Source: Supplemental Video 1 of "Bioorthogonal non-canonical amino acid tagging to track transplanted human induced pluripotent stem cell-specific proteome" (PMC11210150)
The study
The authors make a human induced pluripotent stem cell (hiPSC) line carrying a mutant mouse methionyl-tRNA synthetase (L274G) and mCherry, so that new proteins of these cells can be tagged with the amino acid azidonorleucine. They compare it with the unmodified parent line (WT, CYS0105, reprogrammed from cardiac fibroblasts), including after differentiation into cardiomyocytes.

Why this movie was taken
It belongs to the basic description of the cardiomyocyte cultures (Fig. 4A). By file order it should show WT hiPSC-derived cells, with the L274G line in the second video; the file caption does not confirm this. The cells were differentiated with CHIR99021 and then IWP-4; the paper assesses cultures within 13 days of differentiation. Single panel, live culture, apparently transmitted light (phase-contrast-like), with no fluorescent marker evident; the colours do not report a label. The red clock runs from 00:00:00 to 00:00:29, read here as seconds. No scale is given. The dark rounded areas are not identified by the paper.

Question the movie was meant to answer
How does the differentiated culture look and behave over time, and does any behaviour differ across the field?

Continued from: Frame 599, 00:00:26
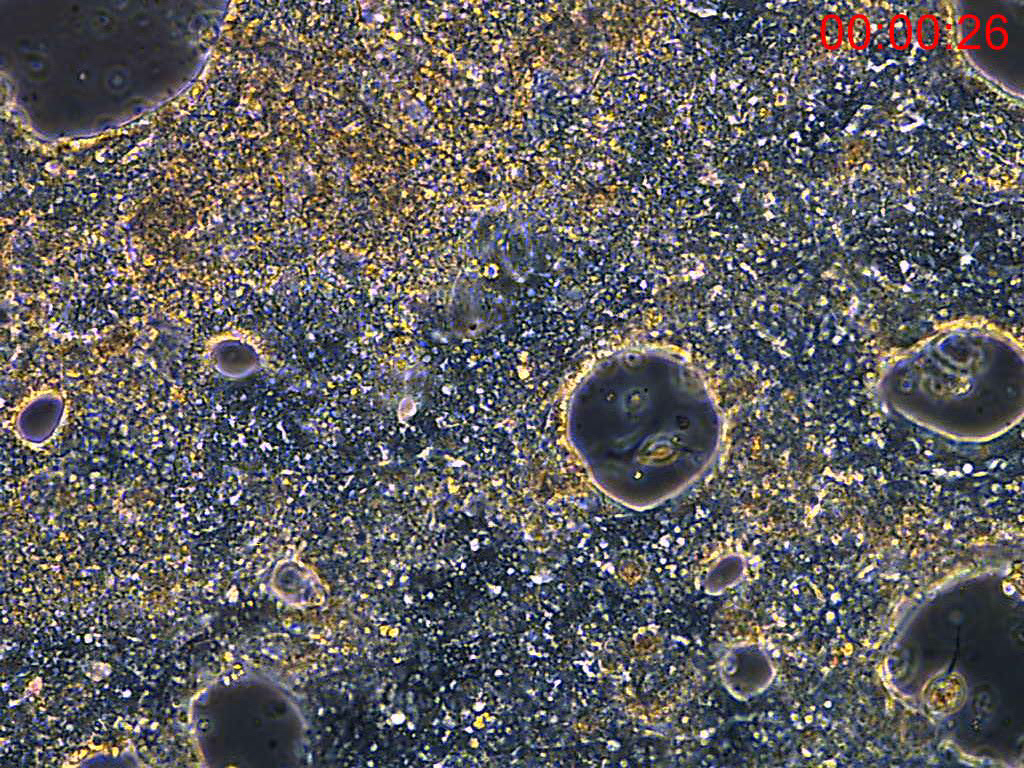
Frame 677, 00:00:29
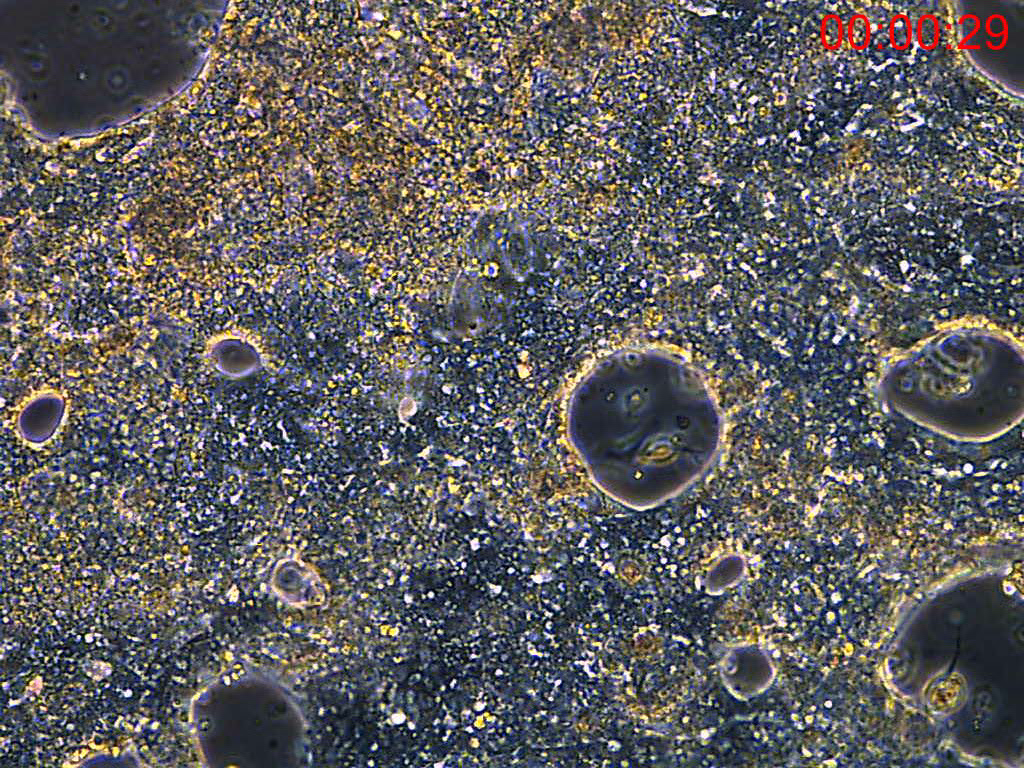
The sheet ends the recording still beating, with its architecture intact. Two more full twitches occur, and in the last frames the upper tissue is already creeping upward into another cycle. The small left gap and refractile bodies are again pulled toward the upper edge and come back close to their resting positions at 26 seconds; the right-hand gaps move about half as far. Travel from rest to peak is essentially the same as in the first beat.

The excursion is small, about one sixth of the small gap's width, but that need not mean weak contraction. Cells attached to stiff culture plastic and to their neighbours can shorten very little, so much of the sarcomere force is probably held as tension in adhesions and matrix. Attachment could also mask active contraction on the right.

Over 29 seconds, the beats support a slow, stable spontaneous rhythm with graded differences in motion and a top-to-bottom order, as expected of a culture containing functional cardiomyocytes. The movie cannot give their proportion, maturity or force, and comparison with the L274G line needs the other video.

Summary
This sheet of hiPSC derivatives behaves as spontaneously beating heart muscle. In such cultures, each action potential raises cytosolic calcium, sarcomeres shorten, and junctions and matrix spread the pull. Calcium removal and elastic recoil then restore rest length. Here only motion is visible, so that molecular sequence is inferred.

The sheet twitches 19 times in 29 seconds, one beat per 1.56 seconds or about 39 per minute, with a spread of about 3% and no missed, extra or fused beats. Each cycle begins with a slow creep toward the upper edge, probably passive towing by muscle outside the view. A fast pull follows, with shortening strongest in the upper-middle thicker tissue. The return is no slower than the pull. Both pull and return reach the upper edge first and the lower edge about 0.3 seconds later, in every beat. Travel and resting gap shapes are unchanged at the end apart from a uniform shift of about one pixel, which is drift, so the tissue recovers without visible contracture, tearing or remodelling.

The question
The movie answers this well for motion. It shows a dense, gap-interrupted sheet beating regularly and keeping its architecture. Behaviour differs across the field in two ways. Amplitude is graded: tissue left of centre moves furthest, the right-hand side roughly half as far, and the far lower right corner least. Timing is graded too: contraction and relaxation pass from the upper edge to the lower. Whether the less mobile tissue lacks cardiomyocytes or is firmly anchored remains unanswered.

Cell identity cannot be judged here. The paper's second video, a red-fluorescent culture that should be the mCherry L274G line, also beats, about 23 times per minute with less even intervals (roughly 2.1 to 3.3 seconds). One field of each cannot establish a difference between lines.

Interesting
First, the 0.3-second wave is constant from beat to beat, which suggests excitation enters from beyond the upper edge along a fixed route. The delay is secure; its cause is not. It looks slow beside the 35 millimetres per second reported for a day-18 human embryonic stem cell-derived monolayer (PMC5339708), unless the field is unusually large. Slow coupling in young tissue or mechanical lag could explain it, and motion can diverge from electrical spread in such sheets (PMC7511828). Simultaneous voltage and motion mapping at a known scale, with a gap-junction blocker, would test this.

Second, the upper middle loses about 2–3% of its area at peak while tissue below and to the sides is first stretched slightly and shortens later. Muscle may be concentrated in the thicker tissue, or simply fire earlier there. Confidence is moderate for the pattern and low for the cause. Calcium imaging, then troponin T staining of the same field, would decide.

Third, gaps report local strain. With each beat the small left gap narrows by about a tenth and the central gap loses about 4% of its area, while the gap at the left edge widens by about 5%. The bodies inside the central gap follow its rim only weakly, as expected if they are not part of the sheet. Their edges may carry continuous tension. Rim laser ablation, F-actin staining and blebbistatin could separate resting tension from beat-driven pull and show whether these are open gaps or fluid-filled cavities.

